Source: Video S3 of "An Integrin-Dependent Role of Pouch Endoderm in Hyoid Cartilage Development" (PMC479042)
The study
The authors isolated a zebrafish integrinα5 mutant (allele b926) in a screen for altered pharyngeal cartilages. They study what this receptor does in the pharyngeal arches, including in the endodermal pouches (outpocketings between arches) and in the neural crest cells that form facial cartilage.

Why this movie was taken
To follow hyoid crest cells during cartilage formation in a live, anaesthetised integrinα5 mutant carrying fli1-GFP; Videos S1 and S2 show wild type. Green is fli1-GFP, which labels crest-derived cells of the arches and persists as cartilage and bone develop; pouches do not express it. Single panel, confocal, 38 to 86 hours post fertilization, 28.5 °C. Stacks were taken every 10 min at 2-µm steps; the movie joins single sections chosen by hand to follow cells, so focal depth can change. No clock or scale bar in the frames supplied. At the start, 1 = mandibular arch, 2 = hyoid arch, white arrow = normal position of the first pouch. A red arrowhead marks hyoid crest cells being followed. Pseudocolours added at the end: blue, hyomandibula cartilage; purple, opercle bone; red, ao/lo (opercular) muscles.

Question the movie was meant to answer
How do hyoid crest cells in the mutant arrange themselves and behave over this period, and which of them contribute to the hyomandibula cartilage?

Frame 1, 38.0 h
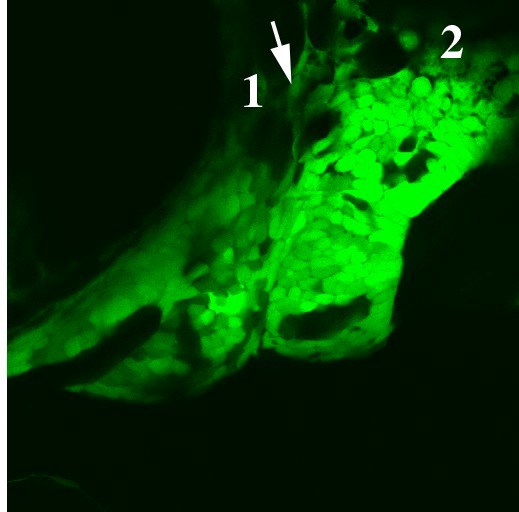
The cranial neural crest has filled the first two pharyngeal arches with skeletal precursors, but the hyoid crest has not yet formed recognisable cartilage. The fli1-GFP cells of the hyoid arch are tightly packed and mostly rounded or polygonal, with a few elongated cells along the border with the mandibular arch. Unlabelled cavities within both arches probably hold mesodermal cores, the future muscles.

Normally the first endodermal pouch pushes out between these arches, and dorsal hyoid crest beside it condenses into the hyomandibula, a triangular plate pierced by a foramen for the facial nerve (PMC11919851). It suspends the jaw and supports the opercular apparatus. Integrinα5 pairs with β1 as a fibronectin receptor, so its loss could disturb pouch epithelium, crest adhesion, or both.

In the wild-type film the pouch is a deep unlabelled cleft separating the two arches. Here its normal position holds only a thin GFP-positive strand, perhaps vascular since fli1 also marks endothelium, with a small dark gap between it and the dorsal hyoid crest. A well-formed pouch is therefore missing from this section, although pouches are unlabelled and a remnant could lie at another depth. Hyoid crest is clearly abundant, however, so the mutant does not lack precursors wholesale. The film will test whether cells near this site organise, and which ones join the cartilage.

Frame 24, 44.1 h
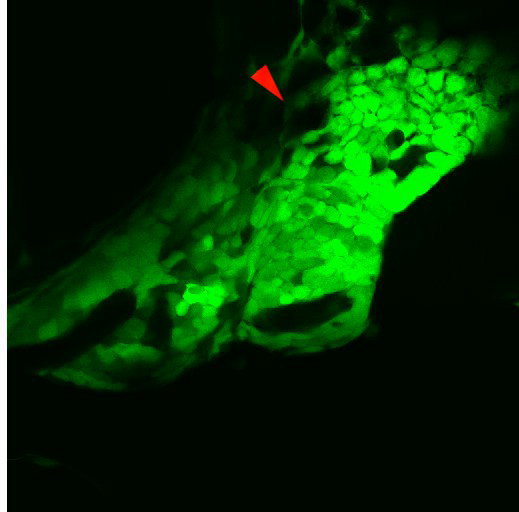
The hyoid crest is still in a precondensation state, but this interval cannot show that it stayed so for six hours: the opening section is held unchanged until about 43.3 h on this scale, and only three new sections follow. If 38 h is when the recording really begins, these cells are probably closer to 39 h old than 44 h. They remain abundant and fli1-GFP-positive and have not built a stack.

In the three new sections the dorsal crest cells look slightly more separately outlined, and some mid-arch cells look elongated across the arch. The small mid-arch cavity also comes and goes, so a different section explains these changes better than loosening, matrix deposition or alignment. The larger unlabelled cavities keep similar outlines, so the probable muscle cores keep their place among the crest.

The tracked site lies at the front edge of the dorsal hyoid crest, near the first pouch's normal position. An unlabelled space still separates the dense crest from the faint tissue there, and no compact group has assembled against it. If the pouch normally organises these cells, its loss could explain this, but unlabelled endoderm cannot be excluded here.

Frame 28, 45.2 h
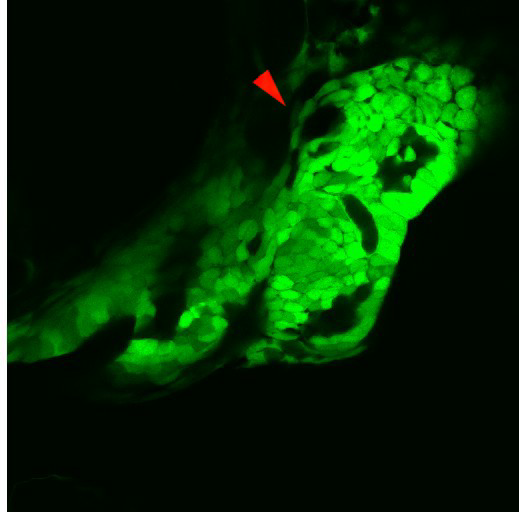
The hyoid crest is still arranging itself around its neighbours, with a few cells apparently dividing, and no ordered stack has formed. A crest cell in the central arch rounds up and then looks two-lobed, and another, in the posterior dorsal cavity, is followed by a pair of smaller cells. Both probably divided, though neighbouring cells entering the section could mimic this.

At the tracked front edge, thin elongated crest cells now line the unlabelled space on its mandibular side, so fli1-GFP cells border it on both flanks. This weakens my earlier suggestion that it could be a pouch between the arches; muscle precursors, a nerve or a vessel within the hyoid crest fit better. Without a pouch marker, that stays provisional.

The slender cavity in the mid-arch appears abruptly with sharp edges, so it is more likely a core met at a new depth than newly opened. Above the ventral cavity, several crest cells lie flattened across the arch in loose rows, possibly an early step toward more ventral cartilage.

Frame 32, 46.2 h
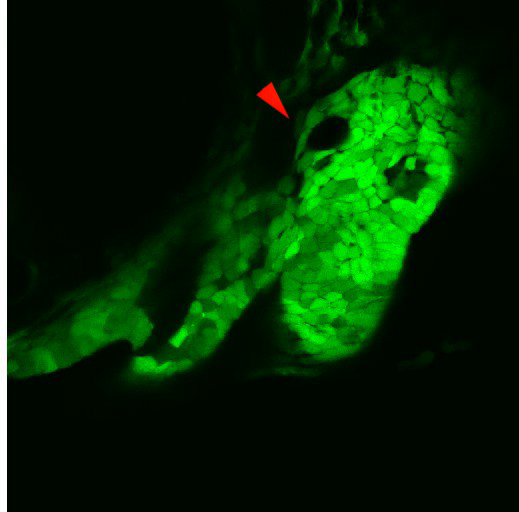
The hyoid crest remains an unstacked, precondensation mass over this hour, and its cells keep their neighbourhoods rather than gathering at the tracked front edge. The elongated cells there still form a thin sheath around the smooth, oval unlabelled space, with no cluster of flattened cells building beside it. In the wild-type film, by contrast, the tracked hyoid crest already forms a compact wedge several cells thick against the first pouch, so local packing beside the pouch site is what this mutant lacks.

The slender mid-arch cavity dims along its whole length before vanishing, and the ventral cavity shrinks alongside it. Crest is unlikely to have invaded the cores so evenly and quickly. The section more probably slid past them, which supports my reading of the slender cavity as a core met at depth. The oval space persists, so it probably extends further through the arch, as a muscle precursor or nerve might.

A cell in the central crest briefly rounds up at 46.0 h, perhaps entering mitosis, but no daughters can be assigned. Cells along the posterior margin lie side by side across the arch, but they already did so earlier, so this is not new chondrocyte stacking.

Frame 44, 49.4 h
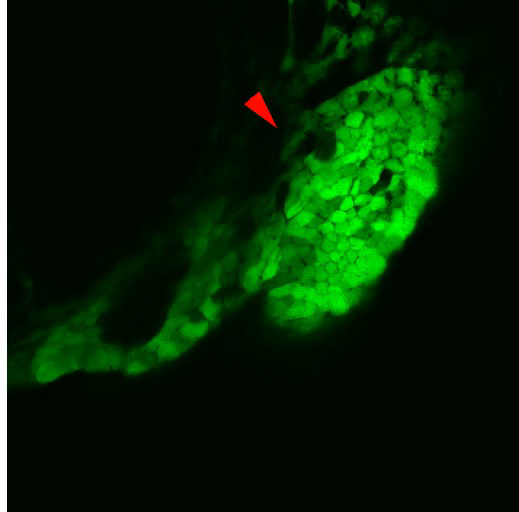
The dorsal hyoid crest remains a cohesive, unstacked mass through about 50 h, and the cells at the tracked front edge have not assembled into a condensation. The elongated cells sheathing the oval space become sparse and faint, while the space narrows and picks up dim GFP along its inner side. The section is probably grazing crest that caps it, though crest spreading over it would look similar. I had inferred that this space runs deep, and it now seems to end nearby.

The mid-arch crest now appears as a cobblestone of small polygonal cells. Real compaction before chondrogenesis is possible, but flattened cells viewed face-on would look the same. The posterior cavity narrows, reopens as a slit, then narrows again, so these frames do not show steady infilling.

The ventral hyoid tip blurs before it shortens, which suggests tissue curving out of the section rather than crest loss. The flattened ventral rows leave with it, so their fate stays unresolved.

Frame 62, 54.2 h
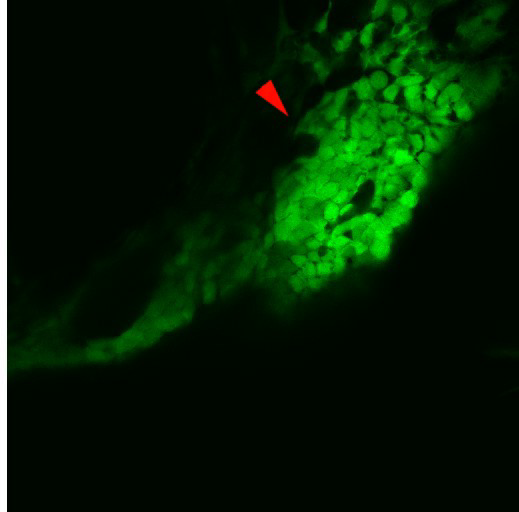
The dorsal hyoid crest is beginning to look regionally different. Toward the front, its cells stay tightly apposed, with faint borders and even fli1-GFP, while the posterior dorsal cells become separately outlined by unlabelled gaps from about 52.6 h. The front group could be an early condensation, since adhesion normally rises before chondrocytes stack, and the posterior cells may be loosening or depositing matrix. A different depth could exaggerate both, and no stack is visible. Precursors within this front crest still divide: at 53.1 h two bright, rounded halves lie face to face across a narrow cleft, as in a cell completing mitosis.

At the tracked edge, a thin rim of crest closes around the oval space. That space fills with dim, cell-like GFP at about 51.0 to 51.5 h, returns as a rimmed oval by 52.1 h and opens toward the mandibular arch by 54.2 h, so my suggestion that crest was capping it or that it ended nearby looks wrong, or at least depth-dependent.

The irregular posterior cavity becomes a smooth oval from 51.8 h, with elongated crest cells curving below it by 54.2 h. It is not being filled, which fits a muscle core kept apart from the skeletal crest, though its identity is unproven.

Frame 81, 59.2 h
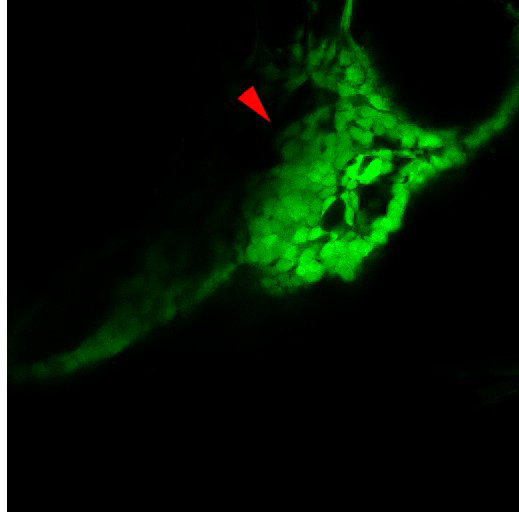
The front dorsal hyoid crest begins to compact into a prechondrogenic condensation, and the tracked cells are left along its front. From about 57 h the borders between its dorsal cells almost vanish: contrast from cell to cell falls to about a third of its 50-h level, while the tracked cells remain coarse and separately outlined. By 58 h they are small, rounded or elongated cells lying in front of the smooth mass behind thin unlabelled gaps. Close adhesion within a condensation would blur borders in this way. The borders partly return by 59.2 h, so section depth contributes, and no stack is visible. Posterior dorsal cells remain individually outlined.

Behind this mass, unusually bright cells surround a small unlabelled space. They could be vascular endothelium, which expresses fli1, or early opercle-forming crest; no bone marker separates these.

The posterior oval has a second cavity beside it at 55.0 h and again at 59.2 h, divided by thin crest strands, so I was describing only part of a compartment. Its return suggests section depth rather than new opening, and muscle remains plausible. The large rounded space posterodorsally is probably the ear, against which the hyomandibula normally forms.

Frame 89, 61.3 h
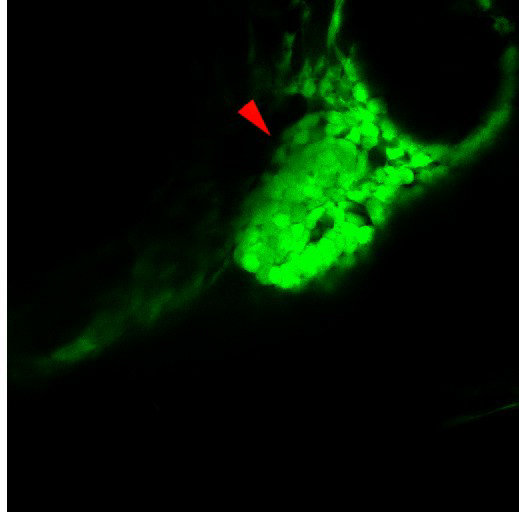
The front dorsal hyoid crest now looks like a real prechondrogenic condensation, probably the start of the hyomandibula. By 61.1 to 61.3 h it forms a rounded, nearly seamless mass with an arced dorsal edge, bordered toward the ear and posteriorly by brighter, separately outlined cells. Such a boundary fits close-packed precursors within looser mesenchyme or early perichondrium, though no stacked chondrocytes are visible. Until 60.5 h two tall cells flank a short unlabelled slit in its dorsal part, and then the slit closes or leaves the section. The whole dorsal arch brightens after 60.5 h and the cavities change together, so a new depth or gain adds to the clarity; it is not sudden GFP induction or compaction.

The tracked cells form a thin, dimmer layer outside its front dorsal edge, and whether they join the cartilage remains open.

Until 60.5 h the very bright cells enclose a space that widens, then flattens to a slit. That favours a fli1-positive vessel over early opercle, although small section shifts could also alter its shape.

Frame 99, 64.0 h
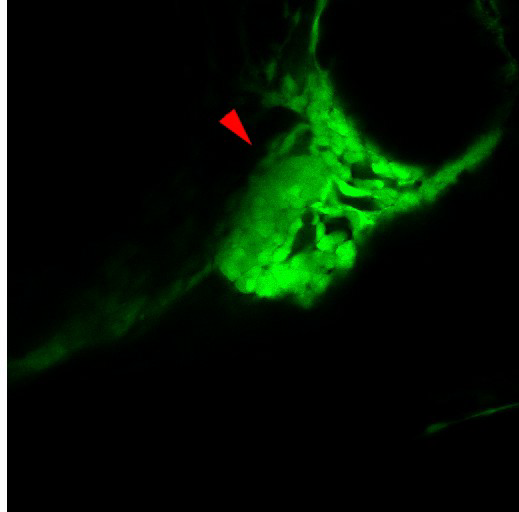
The front dorsal hyoid crest keeps its nearly seamless, prechondrogenic organisation, and the tracked cells still have not joined it. They become a narrow strand of elongated cells, and the unlabelled gap between them and the mass's dorsal edge grows clearer through 64.0 h. This strengthens the view that they are a separate population, perhaps left out of the condensation because no first pouch helps incorporate them, although that cause is a guess and a small depth change could widen the gap. No stacked chondrocytes are visible.

Behind the mass, crest cells are drawn into thin, branching partitions around several unlabelled compartments. These would suit connective-tissue or tendon precursors wrapping developing opercular muscles, but fli1-positive vessels could look similar. The narrow slits between them appear at 62.7 h, are largely lost at 63.2 to 63.5 h and return at 64.0 h, so section depth explains part of this. The two more ventral cavities persist throughout, divided by a column of crest cells from 62.7 h, which supports distinct, stable compartments.

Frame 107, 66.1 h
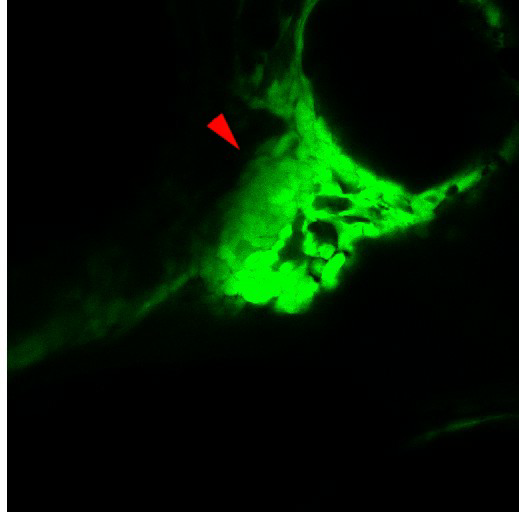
The front dorsal hyoid condensation persists over these two hours without visible stacks of flattened chondrocytes, while the tracked cells may be coming closer to it. They form a slender strand beyond its dorsal edge until about 65.3 h, then look shorter and plumper as the unlabelled gap shrinks to a small wedge by 66.1 h. That weakens my view that they were left out of the condensation: they could be moving in late, although tilting of the section could also shorten the strand and close the gap.

Behind the mass, bright crest cells outline an elongated compartment that tapers posteriorly from 64.8 h, suiting connective tissue around an opercular muscle precursor better than a round vessel. Its partitions rearrange repeatedly, partly through depth changes. The two ventral cavities remain divided by crest, with rounded cells lining the posterior one.

The brightening at 66.1 h affects nearly all the crest at once, so it is not evidence of differentiation.

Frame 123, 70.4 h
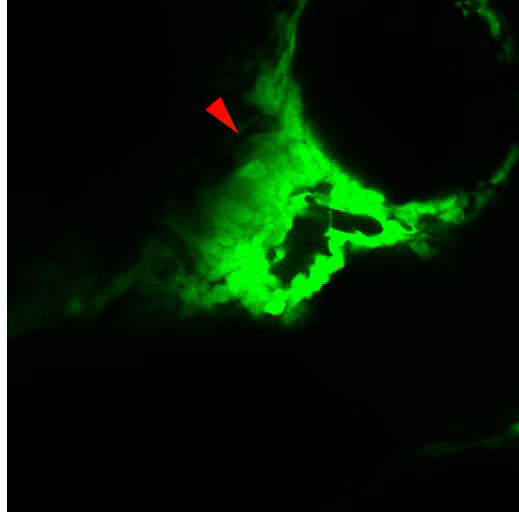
The front dorsal condensation appears to be maturing into hyomandibula cartilage. From 68.2 to 69.6 h, larger, rounded-polygonal cells with faint borders become distinguishable within the mass, as expected if young chondrocytes are swelling and depositing matrix. A thin, brighter layer bounds its posterior side, probably early perichondrium. The cells still form no obvious ordered stacks, and a different section could also make their outlines clearer.

The tracked cells remain a short, elongated group at the dorsal edge. The small unlabelled gap beside them persists without steady narrowing to about 70.1 h and is lost only at 70.4 h, when the whole section changes. Incorporation and exclusion therefore both stay open, and contact alone would not show that these cells become chondrocytes.

The crest column between the two ventral cavities shortens to a stub from 68.2 h, and by 70.4 h one large space remains, so calling them distinct, stable compartments was wrong, at least at this depth. The gradual loss could reflect muscle growth displacing crest, but the abrupt final change throughout the arch suggests a new section. Crest still lines the space, consistent with connective tissue around opercular muscle.

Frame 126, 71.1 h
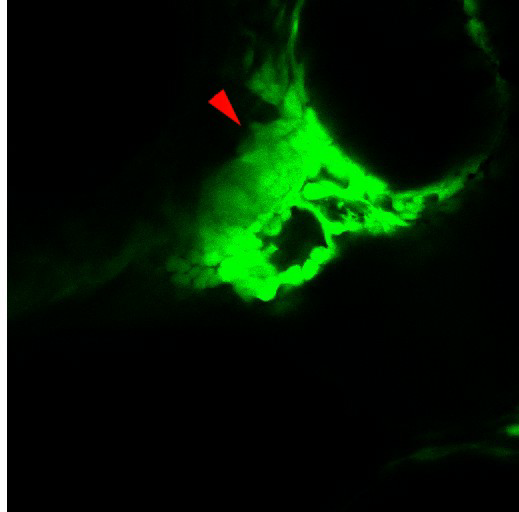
The hyomandibula condensation keeps its cartilage-like organisation over these 40 minutes, and the tracked cells lie against it without clearly joining it. They form a short, dim, forward-pointing shelf on its dorsal edge. The unlabelled slit between them and the crest beside the ear lies where the gap behind the tracked strand was, so it is probably the remainder of that gap and says little about incorporation. A brighter wedge of tissue marks the front junction between shelf and condensation, perhaps a flattened cell at an early boundary. The tracked cells' fate is still unproven, and no ordered stack is visible.

Behind the condensation, crest cells partition the muscle compartments more finely. The upper compartment, divided from the large ventral one at 70.4 h by only a hair-thin strand, is bridged by crest at 70.6 h and crossed by fine, branching GFP-positive processes by 71.1 h, with a thin continuous wall below. Connective-tissue or tendon cells reaching among opercular muscle fibres would look like this, though a section grazing the compartment wall could explain such rapid filling. The ventral space stays open, lined posteriorly by a single row of rounded crest cells.

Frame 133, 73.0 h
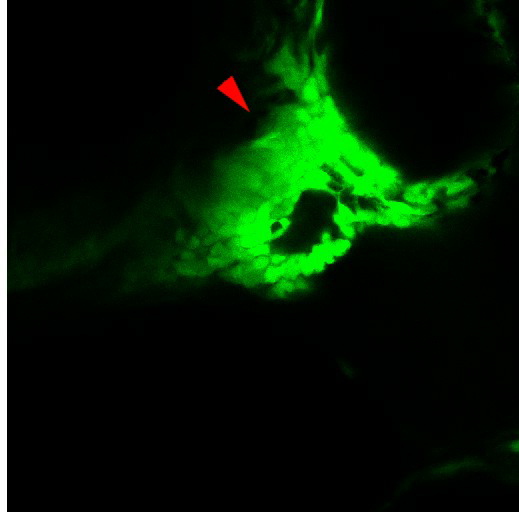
The hyomandibula condensation keeps its cartilage-like organisation, with closely packed, faintly bordered cells and no ordered stacks, and the tracked cells stay attached to its dorsal edge. They remain a dim shelf, and at 72.5 to 72.7 h one or two rounded cells stand out at its tip. The bright tissue at the front junction draws out from 71.4 h into an elongated streak between shelf and mass, clearest at 72.5 to 72.7 h. It could be a flattened perichondrial cell, which would put the tracked cells outside the cartilage proper.

Crest around the probable opercular muscles keeps remodelling. A small process on the front wall of the ventral space becomes, by 72.5 to 73.0 h, a thin loop enclosing its own unlabelled pocket. Connective-tissue cells wrapping a muscle fibre, or a small fli1-positive vessel, would look like this. The upper partitions change from parallel strands at 71.9 h to a finer mesh, probably partly through section depth. The large space stays open, so muscle tissue still seems to exclude crest.

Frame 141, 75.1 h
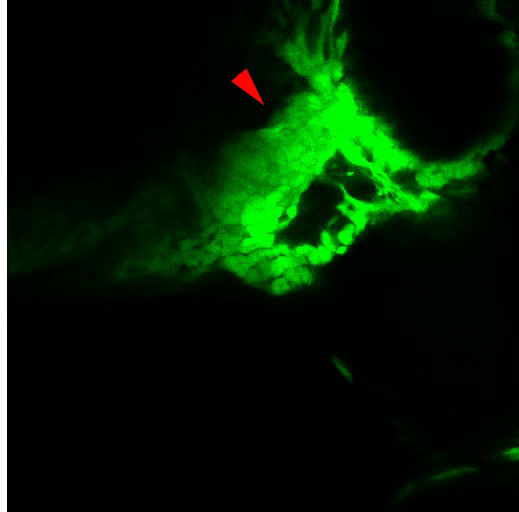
The opercular muscle compartments seem to be enlarging and gaining attachments beside a largely unchanged hyomandibula condensation. A small unlabelled pocket behind the condensation appears by 73.8 h and widens to a smooth oval by 75.1 h, kept apart from the large ventral space by a thin crest strand. Fine, frayed GFP-positive processes converge at its posterior end, as tendon or connective-tissue cells gripping muscle fibres might. Growing muscle would explain the steady widening, but a distant vessel-like streak brightens over the same period, so slow section drift probably contributes.

The loop on the front wall of the ventral space shrinks to a slit and then to a protruding cell, so it was not a lasting wrapping around a fibre, at least at this depth. The posterior row loosens into separate rounded cells.

The tracked shelf stays against the condensation, but a boundary may be forming between them. The streak is strongest in the notch at their front junction, and at 73.5 to 74.1 h and again at about 75 h a thin GFP-positive line runs back from it between shelf and mass. Flattened perichondrial cells would make such a line, which favours exclusion, although it is faint at 74.3 h and its posterior part is unclear. There are still no clear stacks.

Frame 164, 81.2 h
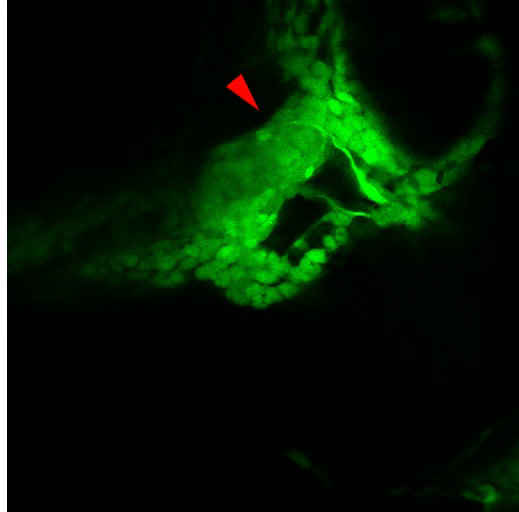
The hyomandibula now looks like a discrete cartilage element with its own boundary, and the tracked cells probably lie outside it. The thin GFP-positive line between them lengthens from about 75.7 h and by 77.8 h arcs over the condensation's posterodorsal end. By 81.2 h it separates the smooth mass from the tracked strip and from the rounded crest near the ear, as flattened perichondrial cells would. This strengthens exclusion, although the front part of the boundary is often indistinct after 79 h and lower overall brightness also makes the line easier to see. Large, faintly outlined cells persist inside the mass without clear stacks.

Behind it, the frayed processes resolve into a long, bright spindle along the upper muscle compartment by 78 to 79 h, with a tail reaching the cartilage. A thin septum below anchors on the cartilage too, which suits tendon or connective tissue attaching opercular muscles. By 81.2 h a strand and the posterior row of rounded cells enclose a narrow space; osteoblasts around early opercle could look like this, but so could another muscle partition.

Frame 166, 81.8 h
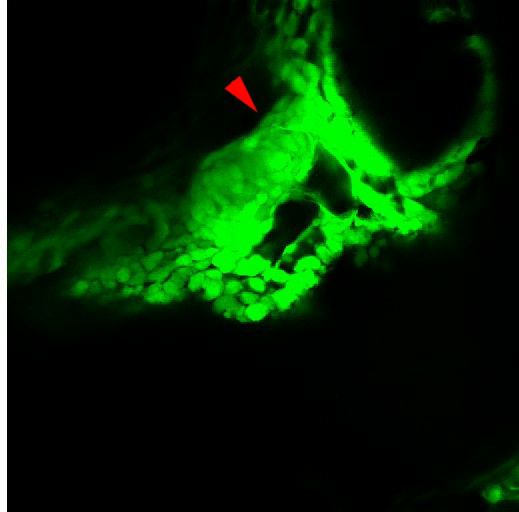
The hyomandibula keeps its own boundary over these 36 minutes, and the tracked cells still lie outside it. The thin GFP-positive line over its posterodorsal end persists through 81.8 h, when it looks partly doubled, as overlapping flattened perichondrial cells might. Beyond it, the tracked strip resolves into small cells continuous with the crest beside the ear, which strengthens exclusion over incorporation, although the front boundary remains indistinct. Inside the line, rounded outlines become clearer at 81.8 h, consistent with chondrocytes separated by matrix but not stacked. Nearly all the crest brightens together, so gain or depth, rather than sudden differentiation, explains much of this clarity and the apparent thickening of the spindle.

The septum between the muscle compartments breaks up at 81.5 h and is continuous again by 81.8 h, so the section probably shifted rather than an attachment failing. The straight strand facing the posterior row persists with its narrow unlabelled space, making it a real structure; early opercle and muscle partition both remain possible.

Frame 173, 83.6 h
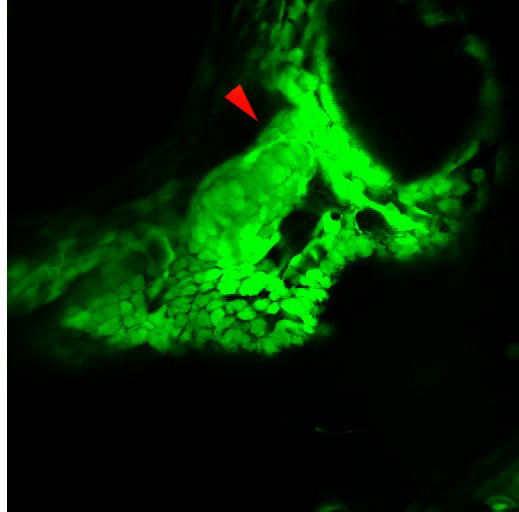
The hyomandibula is becoming more completely enclosed, and the tracked cells still lie outside it. By 83.6 h the thin GFP-positive line over its posterodorsal end continues forward along the dorsal edge, between the cartilage and the tracked strip. The front boundary I called indistinct is therefore now largely visible, strengthening exclusion. Inside, rounded-polygonal cells are more clearly outlined, as expected of chondrocytes parted by matrix, but they form no orderly stacks.

Behind the cartilage, the upper muscle compartment narrows from 82.6 h and gains dim GFP as its septum fades, while a small round space nearer the ear widens. Together with the broader pavement of small cells ventrally, this suggests a shallower or tilted section more than muscle loss or rapid proliferation.

The strand facing the posterior row persists, joined to it by several cell bridges across the narrow space. Osteoblasts enclosing early opercle would fit this somewhat better than a simple muscle partition, though no bone marker confirms it.

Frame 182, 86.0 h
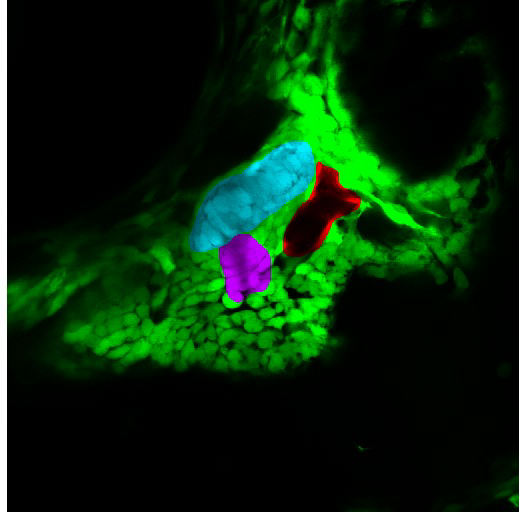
The mutant hyoid crest has produced one compact hyomandibula with an opercle at its ventral end and opercular muscle behind, and the tracked cells appear to have stayed out of the cartilage. The authors' outline covers the faintly bordered mass and excludes the small, elongated fli1-GFP cells along its front dorsal edge, continuous with the crest beside the ear. In the wild-type film the corresponding cells lie inside the outlined plate. The mutant outline covers about a third of the wild-type area, assuming equal magnification and allowing for single chosen sections, and lacks the unlabelled, foramen-like hole of the wild-type plate. Its rounded-polygonal chondrocytes form no neat stacks, but neither do those of the wild-type hyomandibula, so this is not a sign of the mutation. The left-out cells survive as fli1-positive tissue, perhaps perichondrium or connective tissue. A missing first pouch could explain why they were not recruited, but the pouch itself is invisible here.

The muscle outline spans the upper and ventral spaces, supporting muscle identity there; their septum mostly fades by 85.2 h. The opercle outline instead covers bright cells around a dim central groove at the cartilage's ventral end, probably early bone matrix, so my opercle reading of the posterior strand was wrong. That strand changes shape and merges into surrounding crest by 85.2 h, partly through section depth.

